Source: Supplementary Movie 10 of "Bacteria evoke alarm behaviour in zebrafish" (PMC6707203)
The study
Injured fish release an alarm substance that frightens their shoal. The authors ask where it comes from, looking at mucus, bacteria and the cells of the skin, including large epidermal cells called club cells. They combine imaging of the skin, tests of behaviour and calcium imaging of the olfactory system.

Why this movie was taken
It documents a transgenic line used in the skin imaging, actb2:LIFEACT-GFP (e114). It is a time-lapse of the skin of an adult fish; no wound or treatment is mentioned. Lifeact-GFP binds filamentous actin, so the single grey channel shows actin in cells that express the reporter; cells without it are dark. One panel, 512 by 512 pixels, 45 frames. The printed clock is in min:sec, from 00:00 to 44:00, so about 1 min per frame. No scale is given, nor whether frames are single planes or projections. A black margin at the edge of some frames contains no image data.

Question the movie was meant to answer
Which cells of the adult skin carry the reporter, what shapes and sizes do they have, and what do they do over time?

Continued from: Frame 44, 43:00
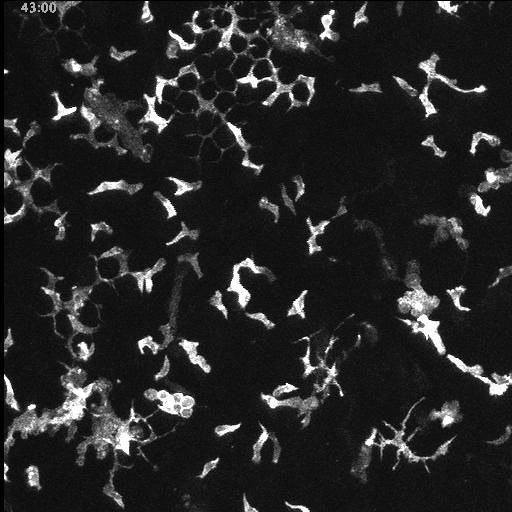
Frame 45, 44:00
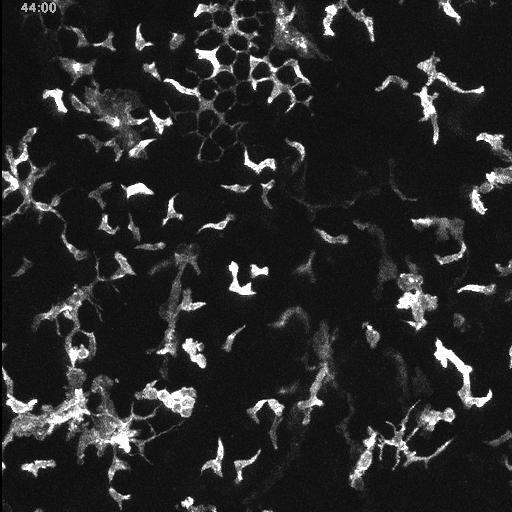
The central branched cell no longer shows its fine arms. A dim upright body and a brighter, thicker cell occupy its place, while blurred bodies and long faint strands appear nearby. One strand follows the same path as a strand seen from about 09:00 to 18:00, when this cell's arms also looked sparse. The tissue has therefore probably shifted in depth here, as it did then, rather than the arms retracting, even though the lower-right branched cell stays sharp. The strands could be processes of deeper cells, but their identity is unknown.

Small cells keep redistributing. The bracket-shaped figure near the middle splits into a bright L and a separate piece, suggesting two cells had met. Bright traffic clears the honeycomb's left side while its star-shaped body remains, joined to thin strands round dark profiles, further supporting a resident cell with woven processes. The broad speckled cell beside it loses its long lower end and widens, probably by retraction.

The bright elongated cell below the speckled cell above the lower-right branched cell no longer extends toward the curved chain; capture remains unproven. The compartmented body keeps its chambers to the end, its nature unresolved.

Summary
Adult zebrafish skin combines a settled, mostly unlabelled epithelium with resident and crawling labelled cells, probably largely immune. Throughout 00:00–44:00, small Lifeact-GFP cells change shape and place within a minute, probably by amoeboid crawling between unlabelled cells. They reuse the same routes: paths taken in the first half of the movie coincide with those of the second, and together outline one mesh of dark profiles spaced about one small-cell length apart. They mould briefly round these profiles, meet and separate, so many apparent arms and rings were temporary composites (22:00–24:00, 34:00–38:00). A few compact cells instead stay parked for 20 minutes or more. The left, central and lower-right branched cells remain anchored; the upper-right one shifts and reshapes (12:00–16:00). Speckled cells differ. The one beside the honeycomb advances by 12:00, withdraws by 20:00 and sets out again at 22:00. The central one moves in bouts, about three of its own lengths by 33:00, stalls at 34:00 above the lower-right branched cell, then keeps reshaping there. Others, at the lower left and on the honeycomb's far flank, stay in place. The honeycomb, its star-shaped bodies and the compartmented body's chambers persist from start to end. Labelled cells brighten and sharpen gradually, without a clear rise in their number, so a slow change of focus or depth is likelier than activation. Neither engulfment nor division is demonstrated.

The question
The movie answers partly. It shows shapes and behaviour well: small, bent, forked or three-pointed travellers; branched cells spanning several small-cell lengths; broad, speckled, lobed cells about two to three small-cell lengths long, some crawling; a persistent mesh; and one chambered body (compare 00:00, 22:00, 32:00 and 38:00). Only relative sizes are available without a scale. Identities are inferred from shape: the authors describe the smaller cells as resembling neutrophils and the larger ones macrophages, and neutrophils marked by mpx:GFP in this skin do have such outlines. In younger zebrafish skin, branched macrophages resembling Langerhans cells stay put for hours while small amoeboid metaphocytes crawl fast (PMC7237208), so some travellers could be metaphocytes; lymphocytes are not excluded. No labelled cell is convincingly a club cell; unlabelled profiles could include club cells or keratinocytes. Rapid turnover at one-minute intervals and uncertain depth prevent reliable tracking or proof of entry into cells.

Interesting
1. Labelled cells may weave the honeycomb. Strands run from star-shaped bodies around dark profiles from 00:00 to 44:00, whether or not bright travellers lie over them, perhaps giving resident sentinels wide contact with their neighbours. Moderate confidence for part of the mesh. Mosaic labelling, a membrane marker and z-stacks could trace its owners.

2. Small cells repeatedly curl round dark profiles, sometimes as near-complete rings (25:00, 30:00, 38:00). Shared routes make following crevices the simplest reading; inspecting particular cells or beginning to enter them remains possible, since club cells can contain other cells (PMC7867084). Wrapping in the image is clear; confidence in entry is low. Faster three-dimensional imaging with leukocyte, keratinocyte and club-cell markers would distinguish these.

3. The compartmented body keeps its actin-ringed chambers for 44 minutes while visitors come and go at its edges. It could be one cell with large, stable vacuoles or a tight cell cluster. Persistence is certain, identity unknown. Membrane, nuclear and lysosomal labels, followed by correlative electron microscopy, could decide.

